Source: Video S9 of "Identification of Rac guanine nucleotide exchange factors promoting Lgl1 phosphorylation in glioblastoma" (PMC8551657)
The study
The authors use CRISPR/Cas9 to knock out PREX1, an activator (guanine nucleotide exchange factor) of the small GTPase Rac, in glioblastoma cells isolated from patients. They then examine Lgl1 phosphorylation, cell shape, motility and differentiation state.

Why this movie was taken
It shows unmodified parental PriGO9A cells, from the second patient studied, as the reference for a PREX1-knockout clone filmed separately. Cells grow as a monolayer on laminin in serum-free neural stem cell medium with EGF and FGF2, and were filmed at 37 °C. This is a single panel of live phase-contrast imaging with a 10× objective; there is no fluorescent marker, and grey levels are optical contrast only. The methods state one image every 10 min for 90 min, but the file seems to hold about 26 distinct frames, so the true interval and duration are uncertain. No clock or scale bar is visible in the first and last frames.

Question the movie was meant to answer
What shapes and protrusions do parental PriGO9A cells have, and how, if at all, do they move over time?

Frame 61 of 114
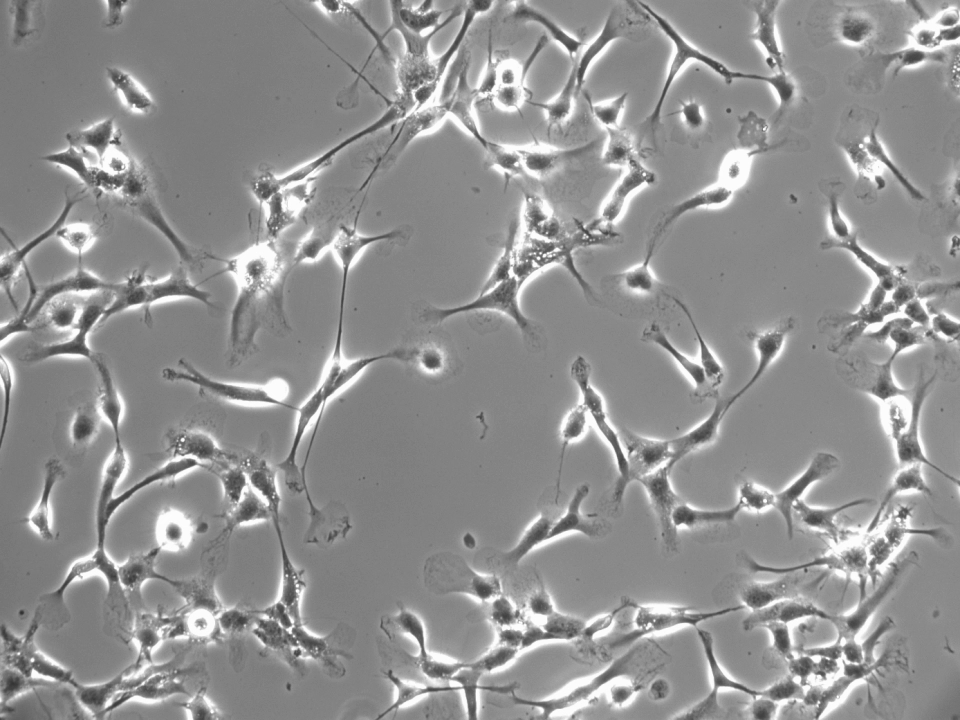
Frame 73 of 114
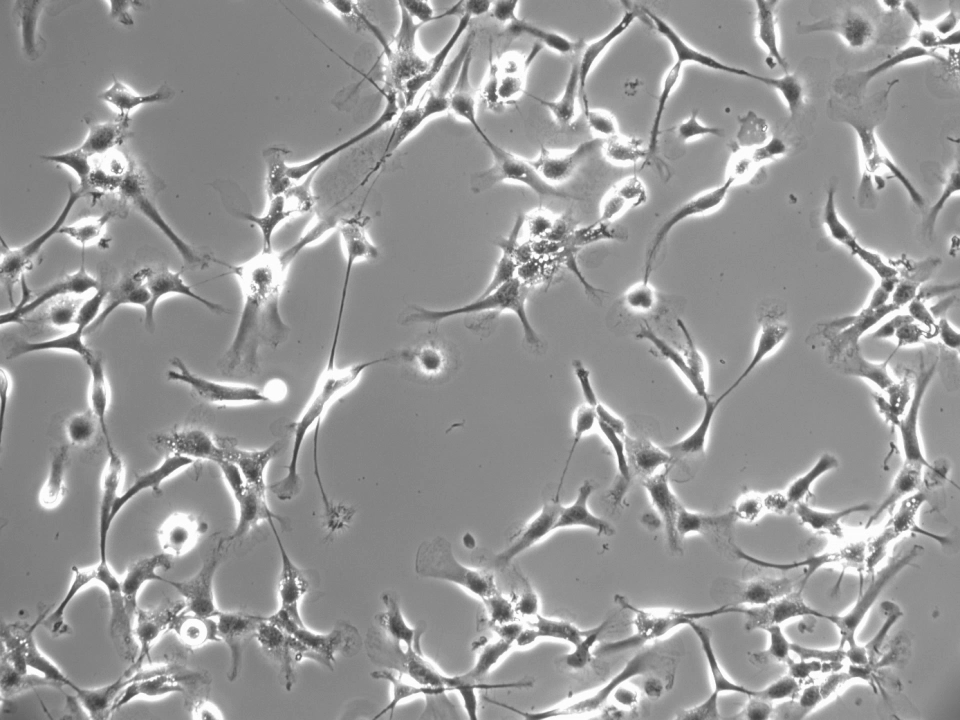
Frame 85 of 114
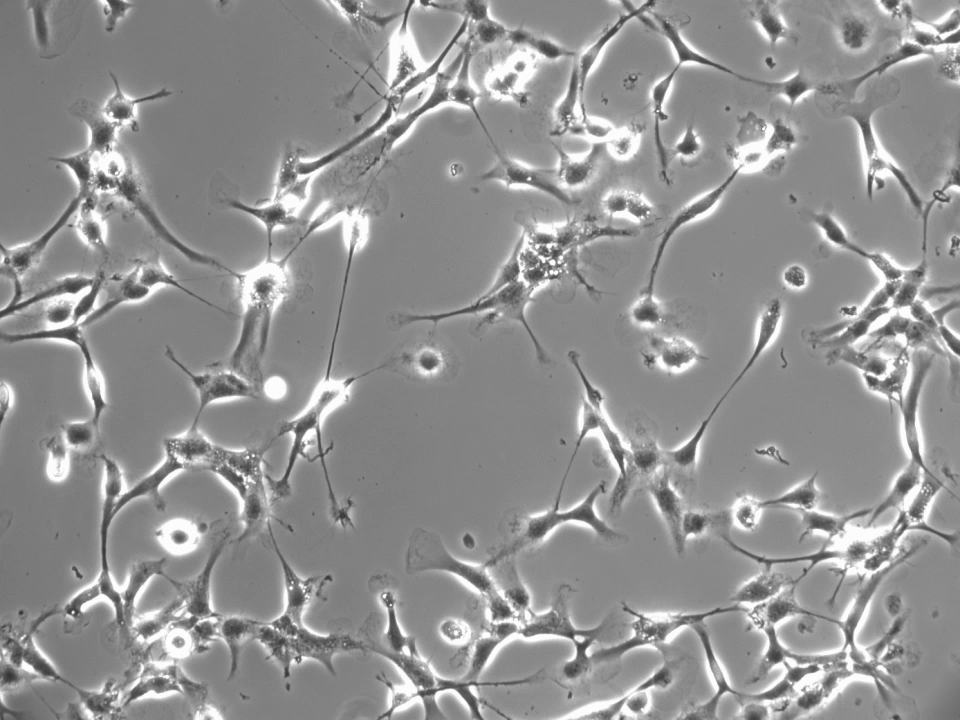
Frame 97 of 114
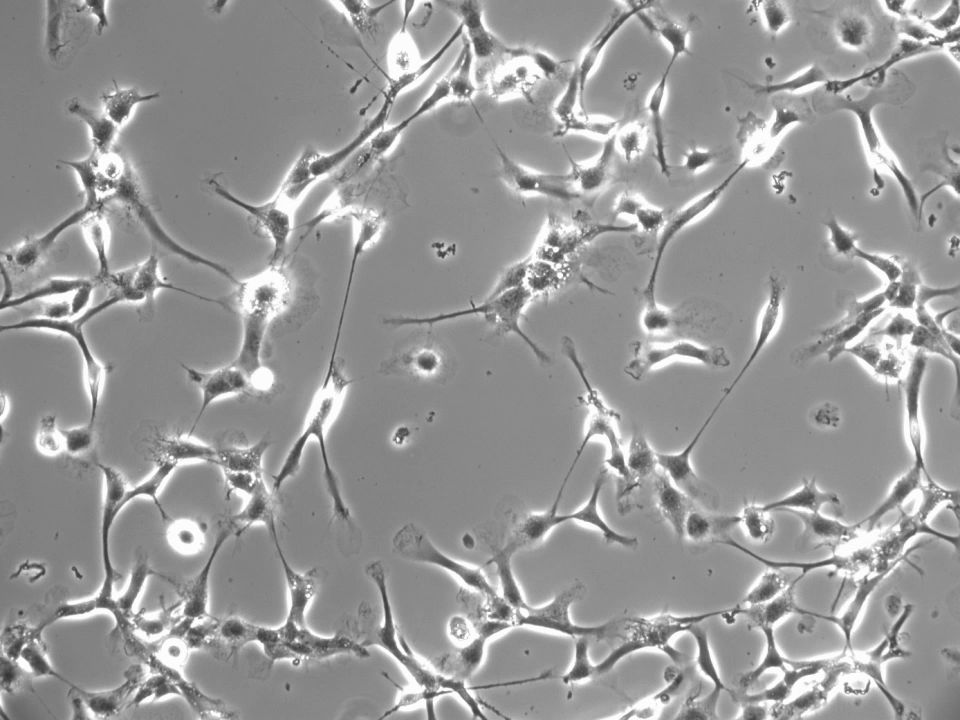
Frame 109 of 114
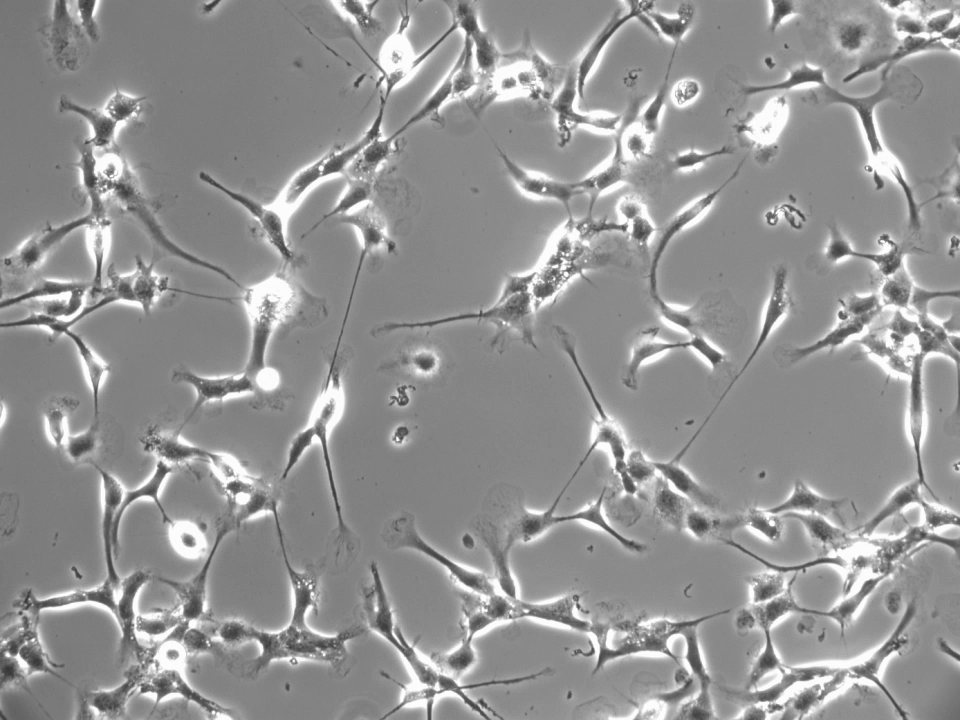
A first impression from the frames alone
A bright sphere left behind by one cell is reached and apparently tugged by another. Seen: the sphere rides on or beside the spindle from frame 1. From about 73 to 87 it stays in place while the spindle draws away and a gap opens (81), so something other than the spindle body holds it. The large haloed cell's flat extension grows toward it. By 93 the sphere has shifted by roughly half its own diameter toward the meeting point of the extension and the spindle, and it stays lodged there to 109 while the extension narrows to a stalk. Inference: the extension may capture the sphere, as an early step in clearing a dead cell or as adhesion to a poorly spread living one. The extension could instead have been heading for the spindle and met the sphere by chance.

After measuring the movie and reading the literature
Bright round cell shifts after neighbour touches it
In a dish of brain tumour cells, one bright round cell that had almost stopped moving jumped by half its own width just after a neighbour's flat extension seemed to reach it, but this single event cannot show what moved it or whether it was dead.

What cannot be tested comes first. This file has no viability dye, membrane label, depth information or short intervals, so neither the cause of the movement nor whether the sphere is dead can be settled. It is one sphere and one jump.

What is seen is solid. A bright round body rides on a spindle-shaped parental PriGO9A cell. The file has 19 distinct images, and drift is smooth and small. From 58 to 88 the sphere moves 1-2.6 px per image while the spindle's end withdraws. Between 88 and 94 it jumps 12.5 px, half its diameter, left and up; its next largest step is about 5 px. Among 206 steps of 16 tracked round bodies in five movies, only this one and one in mmc12 reach 10 px.

The neighbour's extension appears to arrive first. On the sphere's upper-left side, dark texture is absent at 64 and 70, 16 px away at 76 and 4 px away at 82 and 88; most rays on the open right side find nothing at 76-88. The measure has stray readings and sees only projection. Afterwards the extension is a narrow stalk and the sphere stays beside it. An adhesive pull would give this order: astrocyte processes adhere to dead cells and drag them in, and lamellipodia carry bound objects rearward.

Much counts against a firm claim. The direction lies between the extension and the spindle's end, and faint strands still seem to join spindle and sphere at 82-88. The sphere later moves partly back. Ruffles then spread on its far side, from the extension passing beneath or from the sphere itself, and no cup encloses it. Dark clumps settle nearby in the very image of the jump.

Round cells here are often alive. One look-alike in this movie and one cell in mmc10 divide. Another mmc10 cell, rounding up, moves 23, 36 and 39 px per image along its own process, so a large displacement does not require capture. The 15.7 px step in mmc12 follows an image with a large floating sheet beside that sphere, which suggests that medium or debris can shift a sphere. No clear repeat was found in 4 of 4 other movies.

Figures 7 and 8 and the passages read do not report the event; Figure 8 shows only the first image.

Commitment: coupling involving the extension about 50%, including dead-cell clearance about 10%; spindle tether 20%, own movement 20%, medium or debris 10%. It is a single case of a known kind, of low interest.

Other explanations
1. Tether to the spindle (about 20%). FOR: the sphere moved with the spindle earlier and faint strands seem to bridge the gap at 82-88. AGAINST: it barely moved while the spindle withdrew (76-88), and the upward part of the jump does not point to the spindle.
2. Own movement of a living rounded cell (about 20%). FOR: in mmc10 a rounding cell moved 23, 36 and 39 px along its own thin process; in mmc12 a bright sphere bears a lamella; ruffles appear beside ours at 100-112. AGAINST: no process of its own is seen before the jump.
3. Medium movement or falling debris (about 10%). FOR: dark clumps settle at the junction and nearby in the very image of the jump; the 15.7 px step in mmc12 follows the image in which a large floating sheet lies beside that sphere. AGAINST: the nearest tracked rounded cell moves 3.4 px; it is attached, so this is a weak control.
4. Mitosis of the sphere: unlikely. Look-alikes divide here (1 in this movie; 1 in mmc10), so bright spheres can be alive; ours stays round for 19 of 19 images.
5. Dead-cell clearance: about 10%, a subset of the best reading.
6. Drift or repeated frames: excluded.

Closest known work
Nearest: PMC3312890 (opened in part). Cultured astrocytes adhere to dead cells with their processes, drag them to the cell body and engulf them. Same: a process reaches a round body, which then shifts. Differs: normal glia after injury, engulfment shown by electron and confocal microscopy. What is left as new: only that a similar-looking contact and shift occurs once in a patient-derived glioblastoma culture, without engulfment or evidence of death.
PMC5299216 (opened in part): small objects bound near a lamellipodium edge are carried rearward with actin flow. Possible mechanism; differs in 1 micrometre beads on 3T3 cells.
PMC6796833 (opened in part): NIH3T3 cells engulf dying cells; uptake scored with dyes.
Abstracts only: PMC3791455 (macrophage hook-and-shovel), PMC11217441 (glioblastoma cells engulf neutrophils), PMC5505699 (mitotic entosis). Two more searches on glioma cells clearing dead tumour cells gave no direct match.

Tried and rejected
Drift and repeated frames rejected as the cause. The first sphere detector used a wrong crop and failed; disc tracking and template tracking replaced it. These are two methods on the same images, not independent data. The automatic spindle tip broke up and is not used. Tracking of loose dark debris failed, so there is no free-floating control. My earlier draft called the mmc12 sphere's 15.7 px step spontaneous; a floating sheet passes it, so that is withdrawn. My earlier by-eye 70 px for mmc10 is replaced by tracking: 23, 36 and 39 px per image, along the cell's own process. One listed mmc11 body gave no usable track. The Figure 8 scale bar implies an improbably large sphere, so pixel units are kept (inference).

